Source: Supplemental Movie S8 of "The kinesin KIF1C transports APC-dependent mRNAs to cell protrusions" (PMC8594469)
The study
The authors ask how a group of mRNAs found in cytoplasmic protrusions is localized in mammalian cells, and whether particular kinesin motors take part. They follow single reporter mRNAs in living cells and lower individual kinesins with siRNAs.

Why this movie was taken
It belongs to a set of films of cells given control siRNAs or siRNAs against one kinesin; here the target is KIF3A. A live NIH/3T3 mouse fibroblast, about 30 min after plating on fibronectin (early spreading), expresses a reporter mRNA (β-globin coding sequence, 24 MS2 binding sites, mouse Net1 3′UTR) and MCP-GFP (green), which binds the MS2 sites; the green spots are single mRNAs. Left: raw signal. Right: same signal with accumulating tracks of individual RNA spots overlaid; only tracks longer than 2.5 s are shown, and warmer colours mean more linear tracks. Spinning disk confocal, about 6.67 frames per second for 1 min; printed clock in seconds. Scale bar 5 µm.

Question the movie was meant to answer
Where are the reporter mRNAs and how do they move in a cell treated with KIF3A siRNAs?

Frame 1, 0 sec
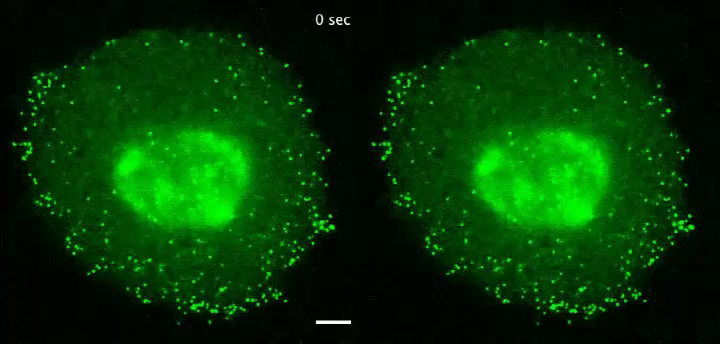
This spreading fibroblast already holds most of its Net1-3′UTR reporter mRNAs at its periphery, despite treatment with KIF3A siRNAs. Single mRNAs, each made visible by many MCP-GFP molecules on its MS2 sites, crowd the margin, with dense groups at small bulges of the edge. The cytoplasm around the nucleus holds few, and one side of the rim is sparser than the rest. The bright nucleus probably holds mostly unbound MCP-GFP, imported by a nuclear localization signal as in most MS2 systems, which keeps the cytoplasmic background low enough to see single molecules.

In other work, the Net1 3′UTR directs mRNA to protrusions through the tumour suppressor APC and stable, detyrosinated microtubules. Microtubule plus ends mostly point toward the fibroblast's edge, so a plus-end kinesin could carry mRNAs outward. KIF3A, a motor subunit of kinesin-2, is a reasonable candidate because its partner KAP3 binds APC. If it were essential, its loss should leave mRNAs dispersed or perinuclear and reduce directed runs.

The peripheral pattern argues against a strict requirement, but knockdown depth is not visible and some mRNAs could have been positioned earlier. No tracks have accumulated yet, so motion remains to be tested.

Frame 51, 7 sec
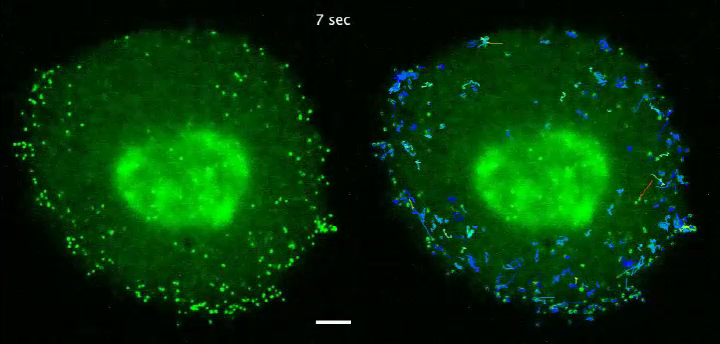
Most reporter mRNAs now prove to be locally confined rather than travelling: over 7 s they leave compact, tangled, low-linearity tracks around the rim, while the raw signal keeps its peripheral pattern. Such confinement probably reflects tethering, perhaps to microtubule ends or the cortex, or hindered diffusion in the thin periphery. The 2.5 s cutoff also favours slow, persistent molecules.

A few mRNAs inside the rim wander in slightly longer, curving paths, and straight tracks are rare. The clearest lies between nucleus and margin: from about 6.4 s one mRNA leaves the inner side of the peripheral belt and covers about 3 µm in roughly a second. It travels mostly along the nuclear flank and drifts slightly away from the rim. A speed near 3 µm/s suggests motor-driven transport on a microtubule. Because it does not head outward, it could reflect dynein, or a kinesin on a microtubule that curves past the nucleus.

Directed motion therefore persists in this KIF3A siRNA-treated cell, but whether it is reduced requires the control.

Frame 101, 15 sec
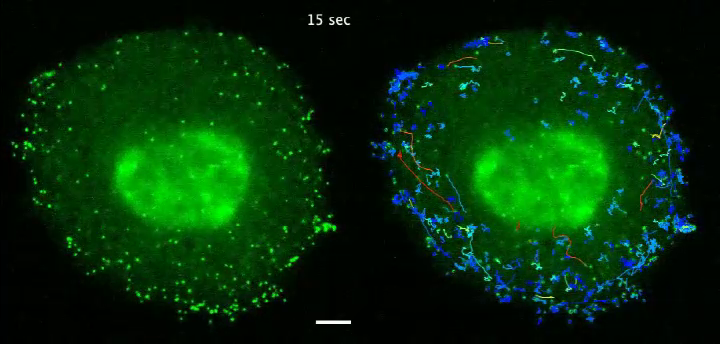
A minority of reporter mRNAs now make long, outward runs in this KIF3A siRNA-treated cell, and their direction can be read as the tracks lengthen. One mRNA travels roughly 11 µm to the margin between about 7.5 and 11 s, near 3 µm/s, then jitters in place there, suggesting delivery followed by capture. A second, starting just inside that route, zigzags some 8 µm to the same part of the rim between about 10 and 15 s. On another flank, a third leaves the perinuclear region at about 11 s and follows a sharply kinked path outward, covering some 8 µm in about 4 s.

Speeds of about 2-3 µm/s and sustained direction argue for motor transport rather than diffusion. If microtubule plus ends face outward, a kinesin is the likely driver, and the kinks could mark bent microtubules or switches between them. This could be another kinesin or residual KIF3A.

Other mRNAs run along the cell edge or the nuclear flank, one covering about 7 µm just inside the margin between 10 and 14 s, so transport is not uniformly outward. Most peripheral mRNAs remain confined, consistent with occasional delivery into a long-lived peripheral pool.

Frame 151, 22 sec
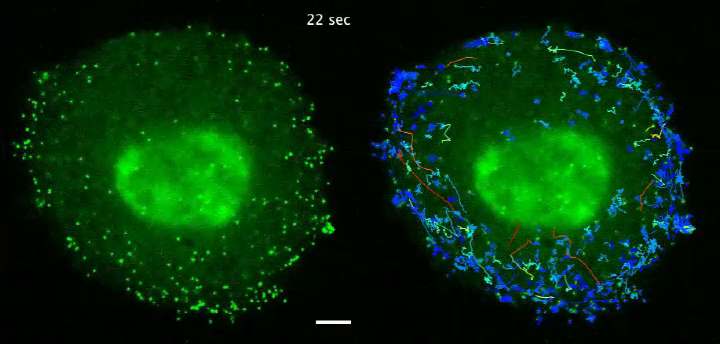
Outward transport continues in this KIF3A siRNA-treated cell, most densely on one side of the nucleus. The mRNA already on the kinked path covers its last 3 µm in about 1.5 s and reaches the peripheral belt by 16-17 s, where its track ends. A second continues away from the nuclear edge for a few micrometres until about 17 s. A third leaves the perinuclear cytoplasm at about 15.5 s and runs some 3 µm obliquely outward until about 17.4 s, when two mRNAs lie almost on top of each other. From that point one carries on along nearly the same line and then hooks back toward its inner side by 18-19 s, while the other heads sharply away toward the rim, covering about 4 µm by 19 s. The two paths could be crossing microtubules. Because the molecules overlap for a moment, which one took which path is not certain.

On another flank, an mRNA runs about 5 µm straight to the rim between roughly 20.5 and 22 s, at 2-3 µm/s, so delivery is not confined to one sector. Elsewhere, new tracks are mostly compact tangles at the rim, while one interior mRNA loops back on itself. The peripheral pattern is unchanged, consistent with a retained pool receiving few arrivals. Residual KIF3A or another kinesin could power these runs.

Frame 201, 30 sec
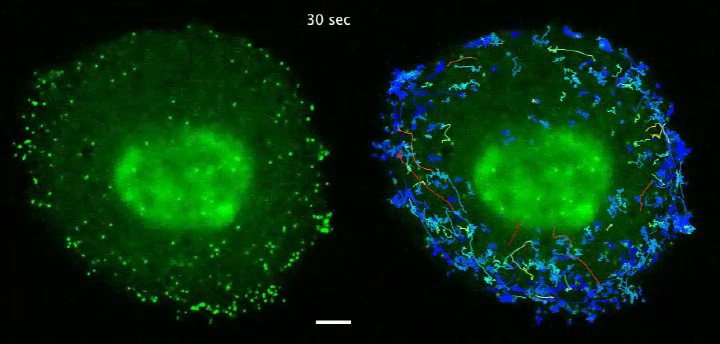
Outward transport goes on in this KIF3A siRNA-treated cell, and one route is now reused. From about 27.8 s, a second mRNA starts at the same perinuclear spot as the one that left at 15.5 s and retraces its first 3 µm. It then continues past the junction without turning, as one mRNA did at 17.4-18 s, covering some 5 µm in about 2 s by 30 s. It can be followed as a separate molecule in the raw signal, so this is not merely the older track redrawn. The reuse suggests a lasting track, probably a stable microtubule or bundle, and a speed above 2 µm/s fits a motor moving along it.

Another mRNA moves a few micrometres nearly parallel to the rim around 25-26 s, perhaps on a microtubule curving along the edge, so not every directed run is radial. Most other new tracks are compact, and the peripheral groups keep their positions. Retention therefore still dominates. Transport capacity remains, but the driving motor and any change in run frequency stay unresolved.

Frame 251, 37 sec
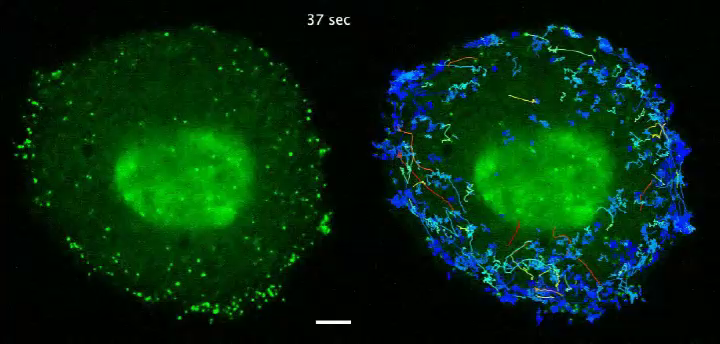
Directed transport persists in this KIF3A siRNA-treated cell, but most of it now runs along the cell edge. On one flank, three mRNAs set off in succession, at about 29, 32 and 34.5 s, and travel 5-9 µm in the same direction just inside the margin at about 2-3 µm/s. They stop within about 2 µm of one another, and the first stays put there from about 33 s. Such convoys suggest a shared, edge-parallel microtubule bundle that gathers mRNAs at one site.

The mRNA on the reused route hooks around at 30.5-31 s, as one did at 18-19 s, and then runs back along an arc roughly parallel to the rim until about 33 s. Two molecules taking the same hook argue that a bent microtubule or bundle sets the path, rather than a chance reversal between kinesin and dynein. Around 32-33 s a neighbouring mRNA moves the opposite way.

Another mRNA, between the nucleus and the margin, jitters in place until about 32 s, then runs some 3.5 µm by 34 s, roughly parallel to the nuclear edge. A confined mRNA can thus engage a motor, or a paused motor can restart. Around 36-37 s, a further run covers a few micrometres along the periphery, although crowding there makes mislinking possible. The peripheral clusters stay in place, so retention still dominates; which motors act remains unresolved.

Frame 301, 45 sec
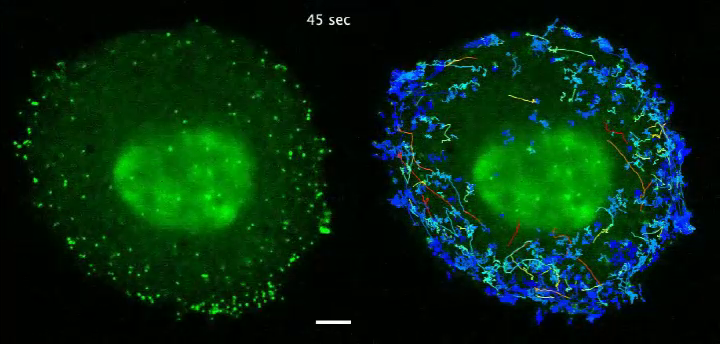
Fast transport now shows on a flank of the nucleus where runs had been few, so this KIF3A siRNA-treated cell is not limited to one active sector. One reporter mRNA starts beside the nuclear shoulder at about 41.5 s and glides along a smooth arc, skirting the nucleus while moving gradually outward. It covers some 9-10 µm by 45 s at a nearly steady 2-3 µm/s, without a visible pause, as expected of a processive motor on one long microtubule or bundle curving past the nucleus. By 45 s it has joined the straight track of the 6-8 s run and is moving in the same direction, so the two probably share a microtubule or bundle.

A neighbouring mRNA leaves around 40-41 s and zigzags some 4-5 µm toward the rim by 43 s, perhaps switching microtubules. On the opposite flank, an mRNA near the inner end of the early 11 µm route sets off at about 43-44 s and moves the other way, along the nuclear flank. Close to the margin there, another jitters until about 44 s and then runs along the edge. Opposite directions in one region suggest either mixed microtubule polarity or dynein alongside a kinesin.

The peripheral groups hold their places. Residual KIF3A or another motor could power these runs.

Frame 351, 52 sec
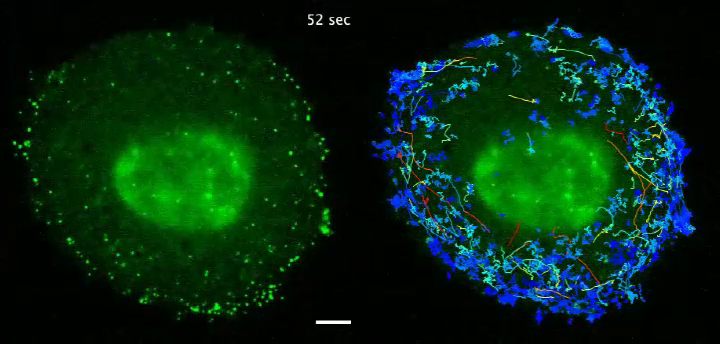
Fast transport continues in this KIF3A siRNA-treated cell, and the flank active at 45 s now shows a shared, branching route. The mRNA on the arc past the nucleus keeps going until about 47.5 s, adding some 4 µm along the straight track of the 6-8 s run and past its end, in the same direction. This supports the shared track suggested earlier, although it now curves along the nuclear flank rather than outward.

From about 48.5 s, a second track overlies the lower arc, then by 51 s diverges where the first bent and heads obliquely toward the rim, covering about 7 µm at 2-3 µm/s. Two mRNAs probably used one microtubule or bundle and took different paths at a crossing, although mislinking at the junction is possible.

Two mRNAs projected over the nucleus also move. One, held in place since at least 33 s, departs at about 46.6 s and crosses some 4 µm by 48 s; the other leaves a compact tangle at about 50 s and runs 2-3 µm straight toward the nuclear edge. Such fast, straight travel suggests that both lie in cytoplasm above or below the nucleus, on microtubules there, and the first shows a long-held mRNA becoming mobile. The peripheral clusters still hold, so retention dominates. The motor remains unidentified.

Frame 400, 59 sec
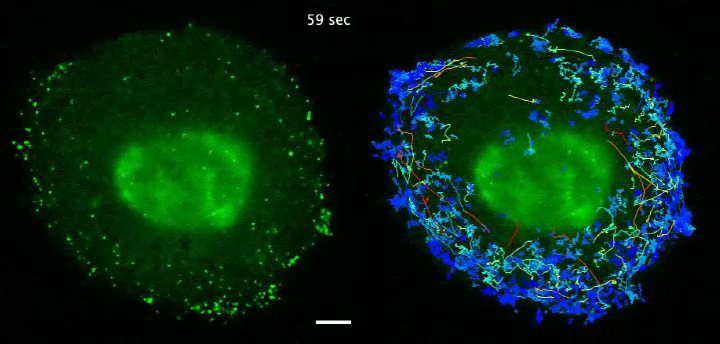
Directed transport continues to the end of the minute in this KIF3A siRNA-treated cell, now most clearly along the rim. From about 53.5 s, a reporter mRNA just inside the margin follows a gently curved path beside the older edge-parallel track. It pauses and slips back slightly around 56 s, then moves on into the mRNA-rich bulge by 59 s, covering roughly 10 µm in all and moving at about 2-3 µm/s between pauses, as expected of motor movement. The adjacent, nearly parallel tracks suggest a microtubule bundle curving along the edge, which could feed mRNAs sideways into a peripheral cluster, although mislinking is possible. On the opposite flank, another mRNA apparently runs 5-6 µm obliquely outward between about 52.5 and 55.5 s.

A few mRNAs projected over the nucleus leave only tiny, confined new tracks; they may be nuclear transcripts or cytoplasmic mRNAs above or below it.

After a minute, the peripheral groups remain and most tracks are compact. The share of detected cytoplasmic mRNAs within 3 µm of the margin has not fallen (about 54% at the start, 65% now), although fading MCP-GFP may lose dim interior mRNAs first. A retained pool with occasional fast transport therefore persists under KIF3A siRNA. This argues against an absolute requirement for KIF3A, but residual protein, another kinesin or dynein could drive the runs. In other work, KIF1C is the main kinesin for this mRNA group (PMC12002053).

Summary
In this spreading fibroblast, Net1-3′UTR reporter mRNAs form a peripheral pool with long residence and occasional fast transport. At 0 s, single mRNAs, marked by MCP-GFP, already crowd the margin and its small bulges, with one side sparser. From 7 s onward, most leave compact, tangled tracks, so they are locally confined, probably by tethering or hindered diffusion in the thin periphery; some stay within about 1.5 µm for more than 40 s.

A minority move at about 2-3 µm/s, fast and persistent enough to suggest motors on microtubules. One runs about 11 µm outward to the margin (7.5-11 s) and then jitters there. Others leave the perinuclear cytoplasm (11-19 s), reuse a route with its hook (15-19 and 28-31 s), follow one another along the margin (29-37 s), curve past the nucleus (41-47 s) and move along the rim (53-59 s). Outward runs probably supply the pool, while edge-parallel runs, which are more numerous, could redistribute it. The peripheral groups largely persist through 59 s, so retention dominates on this timescale.

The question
The movie answers the question partly. It clearly locates the mRNAs in this KIF3A siRNA-treated cell: they are mostly peripheral at 0 s and remain so at 59 s. It also describes their movement well: most are confined, and a few make long, directed runs, seen in the tracks at 15, 30, 45 and 59 s. Outward transport to the margin therefore does not absolutely require normal KIF3A levels. Nor are runs rarer here than in the paper's control siRNA film: with the same tracking, runs of at least 4 µm number 40 in this cell, 15 in the control cell, 5 in the KIF1C siRNA cell and none after nocodazole, which removes microtubules (about 0.22, 0.09, 0.05 and 0 per tracked molecule per minute). These are single cells of different shape, so they show no sign of a loss but cannot exclude a modest effect. Knockdown depth is not visible, and the mRNAs may have been positioned earlier. In other work, KIF1C is required for and co-travels with this mRNA group (PMC12002053), so it is the likeliest driver, though this movie does not show the motor.

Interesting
1. Several mRNAs follow the same route, in one case through the same hook (15-19 and 28-31 s), in another along a straight track in the same direction (6-8 and 41-47 s), with a branch (48-51 s). This could mean that a few stable microtubules carry much of the traffic. Confidence is fairly high for the reuse, moderate for the branch because mislinking is possible, and low for the share of traffic. Imaging microtubules together with the mRNAs, and detyrosinated tubulin after fixation, would test it.

2. Runs along the cell edge outnumber outward ones: of 42 straight runs of at least 3.5 µm, about 27 are mainly edge-parallel, 13 outward and 2 inward. Three that follow one another stop close together (29-37 s), which suggests sideways redistribution, perhaps feeding the mRNA-rich sites. Confidence is fairly high for the motion and low for its purpose. Photoactivating MCP in one rim sector and following its mRNAs, with plus-end markers to show polarity, would test it.

3. mRNAs concentrate at small margin bulges and hold there, with some bright, crowded groups through 59 s. They could be anchored or clustered with one another. In other work, APC-RNA complexes are anchored at the plus ends of detyrosinated microtubules (PMC5638855). Confidence is high for the persistence and low for the mechanism. Two-colour reporters could separate true clusters from crowding, while APC depletion or acute microtubule or actin disruption could test anchoring.

